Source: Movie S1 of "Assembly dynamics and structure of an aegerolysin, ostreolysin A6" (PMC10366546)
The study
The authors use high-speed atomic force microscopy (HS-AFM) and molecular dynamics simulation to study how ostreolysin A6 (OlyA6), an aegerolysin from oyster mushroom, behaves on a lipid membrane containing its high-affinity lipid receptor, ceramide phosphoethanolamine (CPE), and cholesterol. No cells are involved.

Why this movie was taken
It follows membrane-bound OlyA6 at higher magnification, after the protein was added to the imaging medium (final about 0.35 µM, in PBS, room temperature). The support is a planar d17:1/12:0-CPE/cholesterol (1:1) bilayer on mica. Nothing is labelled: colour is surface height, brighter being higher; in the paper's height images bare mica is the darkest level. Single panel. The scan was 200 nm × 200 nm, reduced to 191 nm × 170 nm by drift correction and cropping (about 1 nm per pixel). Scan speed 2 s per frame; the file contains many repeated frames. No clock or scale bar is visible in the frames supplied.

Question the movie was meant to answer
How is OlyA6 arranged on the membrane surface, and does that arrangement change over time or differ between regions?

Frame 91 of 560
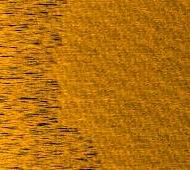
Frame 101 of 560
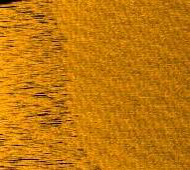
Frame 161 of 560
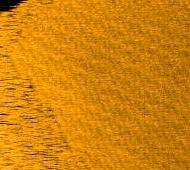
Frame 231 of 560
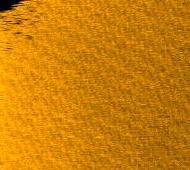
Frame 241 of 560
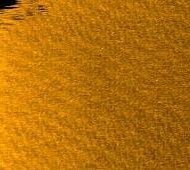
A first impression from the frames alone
A strip of crystal tens of nanometres wide forms in one scan and is mobile again in the next, with the defect nearly stationary. Seen: the rim near the defect lies roughly 50 nm from the field edge at frame 158 and about 20 nm from it at frame 161. It is back near 45 nm at frame 173, and most of the strip is calm by frame 189. The defect corner keeps nearly the same size, so a rigid slide should not produce this. Inference: large, cooperative and reversible ordering near coexistence, where whole strips lock and release in about 2 s. This is the clearest drift-independent sign of melting, and a smooth average growth rate hides it.

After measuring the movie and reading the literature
Crystal edge patch vanishes, then returns, near hole
Where a two-dimensional protein crystal grows toward a hole in its membrane, one patch of the crystal edge about 20 nm wide is there in one scan, gone in the next and back in the one after, while lower parts of the same edge keep advancing.

OlyA6 first covers the membrane as a mobile layer seen as dark streaks, then orders into a crystal of 6.5 nm stripes that grows toward a hole. The question was whether a strip of crystal forms in one scan and is mobile in the next.

What could not be tested comes first. There is one movie, one event, a 2 s interval, and no change of tip force or scan direction. Cause and cooperativity are therefore open.

The four frames compared are successive scans, 15 to 18 of 57. Beside the hole the upper rim goes from 52 to 24, back to 46, then to 29 nm from the field edge. In a fixed patch there the stripe lattice is absent, present, absent and present, and roughness agrees, while bulk crystal does not change. The calm strip has lattice phase continuous with the bulk, so it is crystal and not a feedback effect. Across 35 tiles, crystal became mobile in the next scan in 5 of 1,418 cases, all on the hole side; 3 of those 5, in two tiles, were crystal again one scan later.

The reader overstated the extent. The middle of the strip keeps its lattice in scan 17 and the lower rim advances throughout. About 830 to 1,460 nm2 is lost from scan 16 to 17 while a similar area is gained lower down. It is the largest retreat in all nine rim settings, nearly tied in two.

Drift is the main threat. Large slides along the hole's edge also fit the lattice and the hole. One would turn the retreat into pure growth, and one fits the scan 17 to 18 change no worse than a small shift. When the patch is moved with the small shifts, its state in scans 15 and 18 is marginal. Against a slide, lattice shear within scans shows 5 px or less of drift relative to the median scan, with larger synthetic slides recovered; no slide removes the rim's shape change for scans 15 to 17; and small shifts give better agreement of tile states, 162 of 177 against 143 of 186. Three opposite jumps between scans would be needed. This is unlikely but not excluded.

The supported reading is local loss and regrowth at this crystal edge during net growth. The paper already reports this kind of behaviour on another patch, with gains and losses of about 15 to 18 nm per interval and intervals of net loss. It shows this field only as stills. Annexin-V lattice borders fluctuate similarly. The finding is a further instance of a reported effect.

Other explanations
1. Sudden slide along the hole edge between scans (about 12%). For: large lattice-consistent slides also fit the hole. (-21,+9) for 15>16 and (-22,+6) for 17>18 would cut the mean advance to near zero; for 17>18 the slide fits rim shape no worse than the small shift (SD 6.9 vs 7.8 px); (+26,-18) for 16>17 turns the retreat into pure advance, leaving 2 crystal-to-mobile and 41 mobile-to-crystal tiles. Against: no slide removes the shape change for 15>16 or 16>17 (SD at least 11.6 px); no fast drift within scans; opposite jumps would be needed in three successive flybacks. A flyback jump cannot be excluded.
2. Feedback or force change that only looks calm (about 3%). Against: the calm strip carries lattice with phase continuous with the bulk while the same scan shows streaks lower down.
3. Tip-assisted loss of edge molecules (about 25% as a contributor, overlaps with the main explanation). For: only the edge is affected and the tip scrapes it. Against: the patch re-forms under the same scanning. Untested.
4. Change in hole size (low): hole depth at x=0 is 9, 11, 6, 9 px, too small for a 20 nm rim change.

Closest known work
Nearest: PMC10366546 (source, opened). Same protein, lipid, instrument and length scale; crystal gain and loss near a membrane edge. Differs: another patch, scored stripe by stripe. Left as new: only that the field of Movie S1 also shows it, as a patch several stripes wide beside a hole.
PMC6957514 (opened, passages): annexin-V 2D lattice border by HS-AFM at 0.3 s per frame; some sectors grow while others shrink, with association and dissociation rates fitted. Same kind of edge fluctuation with better time resolution; differs in protein, and in an isolated lattice on a partly covered patch.
PMC4560778 (opened, passages): DNA origami lattices on a bilayer; repeated association and dissociation of monomers or small oligomers at boundaries. Different material, larger scale.
PMC10975569 (opened, passages): later aegerolysin paper; no 2D crystal dynamics in the passages returned.
PMC9778525: search result only, not opened.

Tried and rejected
Threshold-based rim finders were noisy and replaced by a smooth-path fit, then checked at 9 settings. Lattice phase alone fixes displacement only up to a lattice vector, so hole position and within-scan shear were added. Rejected from the first reader: that a stationary hole corner alone rules out a slide; that the whole strip releases; that this is the clearest drift-independent sign of melting, since a between-scan slide still matters for its sign.

